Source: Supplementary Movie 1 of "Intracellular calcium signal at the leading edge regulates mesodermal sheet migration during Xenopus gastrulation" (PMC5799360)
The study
The authors film intracellular calcium in the leading edge mesoderm (LEM) of Xenopus laevis gastrulae, the tissue at the front of the migrating mesodermal sheet, and use drugs that lower or raise calcium to test whether it matters for migration.

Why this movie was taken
It is part of the basic description of calcium in single LEM cells, at higher magnification (20x objective, spinning disc confocal). The sample is an untreated "cap-less" embryo: the animal cap is removed at stage 12-12.5 and the embryo is placed animal side down on fibronectin-coated glass and viewed from below. The caption says leader cells are filmed; no structures are labelled in the frames. Left: membrane-targeted RFP (greyscale), showing cell outlines. Right: YFP/CFP ratio of the FRET calcium indicator YC-Nano3GS in pseudocolour, from dark blue/purple (low ratio, low calcium) to orange/yellow (high); speckle over the black area is probably background noise. Printed clock 0 to 360 s, 13 frames, so about 30 s apart if evenly spaced. No scale bar.

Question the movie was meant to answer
Does calcium change within individual leader cells over these minutes and, if so, where in the cell and for how long?

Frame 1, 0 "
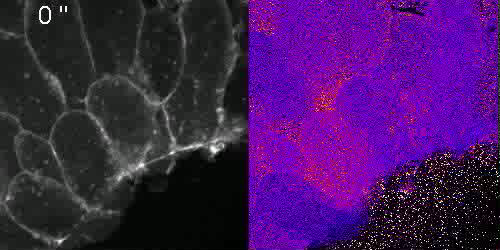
Leading edge mesoderm migrates as a cohesive sheet: its cells crawl with integrins on fibronectin while holding on to one another through cadherin contacts. In the embryo the substrate is the fibronectin-lined blastocoel roof; here the roof has been removed and coated glass replaces it, so the cells are seen from below. The membrane RFP shows tightly packed cells, with the front row facing open substrate. Membrane is concentrated along that free margin, and faint, thin processes reach past it, consistent with ruffles and lamellipodia.

YC-Nano3GS reports cytosolic calcium: binding brings its CFP and YFP closer together, raising the ratio. Calcium is normally kept low by pumps and rises when channels open in the plasma membrane or ER, so the movie asks whether leaders show such rises, where, and for how long.

At this moment most cells sit at a low ratio. One elongated leader is modestly higher throughout its body, and so is the small follower pressed against its outer flank, while the leaders on either side stay low, so the difference largely follows cell boundaries. A small, stronger patch lies just behind the elongated leader, mostly in the narrow front tip of another follower. These could be transients beginning or fading, or simply higher resting levels; one frame cannot tell.

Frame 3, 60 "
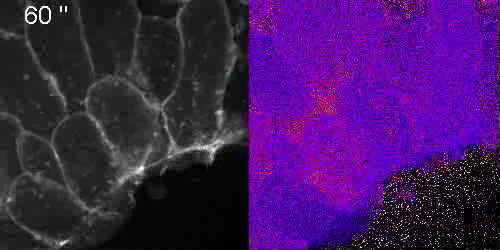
The elongated leader seems to be letting its calcium drift back down: its ratio is still modestly raised at 30 s but weaker by 60 s, though still above its low neighbours along the front. The small follower on its outer flank falls in parallel, from a similar starting level. That fits the tails of transients better than fixed resting levels, although the falls are small and the ratio noisy. Pumps returning calcium to the ER or out of the cell are the likely cause, but they are not measured here. No neighbour rises as these two fall, so there is no sign of calcium spreading between cells; two touching cells declining together could mean a shared earlier event or coincidence.

The patch in the narrow tip of the follower behind the elongated leader persists at all three times, so it behaves more like a locally raised level than a brief event.

Meanwhile the front row's free margin keeps remodelling its ruffles and fine processes, while the cell contacts keep their arrangement. Protrusion therefore continues without a large calcium rise. The whole field shifts slightly toward the open side, but loose material ahead of the front shifts with it, so advance over the glass cannot be judged.

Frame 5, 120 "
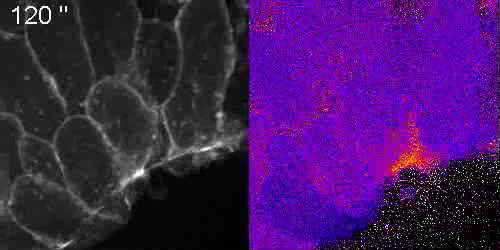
A localized calcium transient has started at the leading edge. At 60 s this part of the front was quiet; by 90 s the ratio rises faintly just behind the free margin, and by 120 s it is the strongest signal so far. Its shape, broad at the margin and tapering backward, matches a narrow wedge of cytoplasm between two leaders: the one beside the elongated leader, on the side away from the small follower, and the next along the front. A membrane line partly separates the wedge from the first of these, so it probably belongs to a thin cell or process reaching the edge there. By 120 s the front of that leader has also begun to rise while its middle and rear are still at rest, and the leader on the wedge's other side stays low, arguing against a sheet-wide wave.

Onset at the margin fits local entry through plasma membrane channels, perhaps mechanically opened; in other adherent cells, traction forces evoke local Piezo1 calcium flickers (PMC6685976). ER release is equally possible.

The elongated leader and its small flanking follower have both come down to a low level, consistent with modest elevations lasting a minute or more; the older patch in the follower behind is weaker but not gone. The margin keeps remodelling, with ruffles below the active region, but without obvious contraction or advance yet.

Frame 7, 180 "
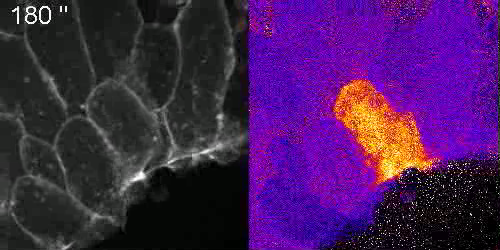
The local rise at the margin has grown into a transient that fills the adjoining leader. At 150 s the ratio was highest along the free edge and in the wedge, falling off toward the leader's rear; by 180 s it is high from front to back, strongest near the margin. The leader's front reaches half its rise only about 20 s before its rear, less than one sampling interval. Such rearward filling in about a minute suggests a regenerative wave, probably calcium-induced release from the ER amplifying an initial entry or release, though diffusion from a sustained source at the front could contribute.

The signal stops sharply at this leader's borders with its followers and side neighbours, which stay low or nearly so, so whatever coupling links them does not pass the full transient on. Leader and wedge now share a similar ratio, but a membrane line still partly divides them and the wedge rose first. The wedge is therefore most simply a second, coupled cell, or an overlapping process.

The leader's body keeps its outline, so no contraction linked to the rise is visible there. The margin under the wedge does become barer and slightly concave by 180 s, which could be local retraction or ordinary ruffle turnover.

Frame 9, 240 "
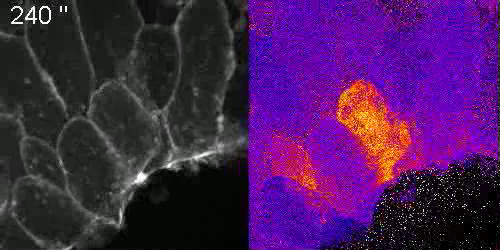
The wedge is recovering before the leader behind it. At 210 s the wedge has already begun to dim while the leader holds its peak, and by 240 s the wedge has dropped sharply while the leader's body remains high, only slightly dimmed. The rise began in the wedge and the fall begins there too, so each compartment runs its own transient, with pumps probably outpacing entry or release first in the wedge. The limit of the signal follows a membrane line that now clearly encloses the wedge, which favours a separate cell or thin protrusion over one continuous cytoplasm, though a withdrawing lamella could look similar.

A second transient has started within 30 s in the small follower on the elongated leader's outer flank. The whole cell is already raised at 240 s, most strongly at its front tip, so the exact starting point was not caught. Fainter signal extends forward toward the margin, along the border between the elongated leader and the next leader. This may be a protrusion of the follower beneath its neighbours. The elongated leader has crept up only slightly, as has the front of the leader on the wedge's other side, so no full transient crosses between the two active cells.

At the margin, the thin lamella ahead of the elongated leader withdraws, leaving a smooth, membrane-dense concave edge, although that cell has had no large calcium rise; cell bodies change little.

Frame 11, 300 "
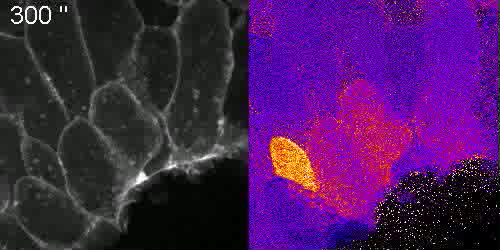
The small follower's calcium transient has reached a uniform high within 30 s: the tip-weighted rise of 240 s is cell-wide and near its peak by 270 s and holds at 300 s. Like the first leader, it was strongest at its front while rising, then filled and stopped at its borders, consistent with regenerative ER release, though entry is not excluded.

The first leader is recovering. Its front and rear fall together and its middle last, the rear looking dimmest at 270 s partly because it peaked lower. By 300 s only about a third of the rise remains, after roughly two minutes above half its peak. Recovery through the body is thus nearly synchronous, as expected if pumps work throughout the cell, while the wedge is closer to rest.

The elongated leader between them continues its slow, low rise, now through its whole body and slightly higher along the flank facing the follower. The leader on the wedge's other side shows a similarly modest rise, although it does not touch the follower. Slow rises in two front cells could be new transients beginning or weak coupling through gap junctions, so independent firing is less certain; cells farther back stay low. Cell outlines show no clear contraction, and the concave edge ahead of the elongated leader stays smooth while ruffling goes on beside it.

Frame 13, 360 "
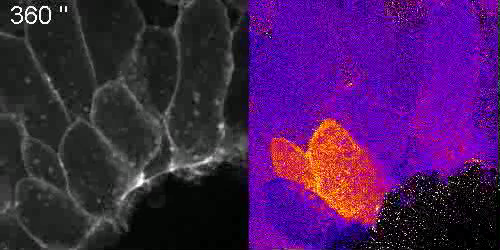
The elongated leader has now developed its own strong transient, so its slow rise up to 300 s was probably the onset. At 330 s its ratio is highest along the flank touching the small follower and similar from rear to front; by 360 s nearly the whole cell is high, with the flank beside the first leader lagging. This cell ramps up over about two minutes and grades from side to side, unlike the first leader's fast filling from the front, so front-first onset is not a general rule. Grading away from an active neighbour makes a contact-borne trigger plausible, perhaps through gap junctions or mechanical pull. However, the follower's signal may overlap that flank, other cells bordering the follower stay low, and coincidence remains possible.

The follower is recovering: it has dimmed slightly by 330 s and lost about half its rise by 360 s, its tip staying highest, although overlap with the leader could brighten that tip. The first leader is back at baseline, and the modest rise in the leader on the wedge's other side is easing. The elongated leader and the follower were also the two cells modestly raised at the start; if those were fading transients, both cells fire repeatedly, minutes apart. Cell bodies keep their shape while ruffles return ahead of the elongated leader, so any effect on migration is not resolved here.

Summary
Leading edge mesoderm cells crawl on fibronectin as a joined sheet, and against a low resting level some of them fire calcium transients at different times. At 0 s an elongated leader and the small follower on its outer flank were modestly raised, and by 120 s both had quieted. From 90 to 120 s calcium rose in a narrow, membrane-bounded wedge at the free margin, between two other leaders. It appeared at the front of the leader between wedge and elongated leader at 120 s, filled it by 180 s, fell to about a third of its rise by 300 s and was at baseline by 360 s; the wedge recovered earlier. The small follower began between 210 and 240 s, was full by 270 to 300 s and had lost about half its rise by 360 s. The elongated leader rose slowly from about 240 s and was nearly full at 360 s. The leader on the wedge's other side rose only modestly, peaking around 300 to 330 s.

Ruffling continued with little change of cell-body shape. One lamella withdrew between 150 and 240 s ahead of the elongated leader, before its large rise. The sheet shifts toward the open side, but loose material ahead shifts equally, so true advance is not measured and the movie links no transient to movement.

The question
Yes, and the movie answers it partly. Calcium changes strongly within minutes in single cells. The 120 s frame shows a rise confined to the margin, 180 s a leader filled from front to rear, and 300 to 360 s its recovery and the elongated leader's rise. The one complete leader transient stayed above half its peak for roughly two minutes and took about four from onset to baseline; the follower's half-height duration was also about two minutes. Place varies: the first leader filled from the front, its front leading its rear by about 20 s, while the elongated leader rose slowly and was highest along its follower-facing flank. Two leaders, 30 s sampling and an unfinished second leader transient leave typical duration, frequency and exact starting points unsettled.

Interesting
First, calcium activity may pass selectively between cells. The wedge rose about 30 s before its leader and recovered earlier, so it is probably a separate compartment, perhaps a cell. The elongated leader fired beside the active follower, but its slow rise began at nearly the same time as the follower's, and most bordering cells stayed low. These two cells were also raised together at the start, so a shared rhythm is as plausible as a trigger. Confidence is low; longer recordings, and local calcium uncaging with and without gap-junction blockers, would test it.

Second, the first leader's transient starts locally and then fills the whole cell, suggesting that store release amplifies a small trigger. The follower's tip-weighted rise fits this, but the elongated leader does not clearly. These cells hold releasable calcium: in the paper's uncaging movie, IP3 raised calcium across the targeted cells. In Xenopus chordamesoderm, thapsigargin, which exhausts the stores, made calcium flashes rarer (PMC2814847). I am fairly sure of the pattern in one cell but not the mechanism. Faster imaging in calcium-free medium, or with IP3-receptor inhibition or store depletion, would separate entry from release.

Third, a membrane-dense arc spans several leaders' free margin and becomes smoother and more concave from about 210 s, where the lamella withdrew. It could mark shared tension, or simply folded, overlapping membrane. Confidence is low; actin and myosin reporters with laser cutting would distinguish these, and combining them with calcium imaging would show whether transients precede tightening.

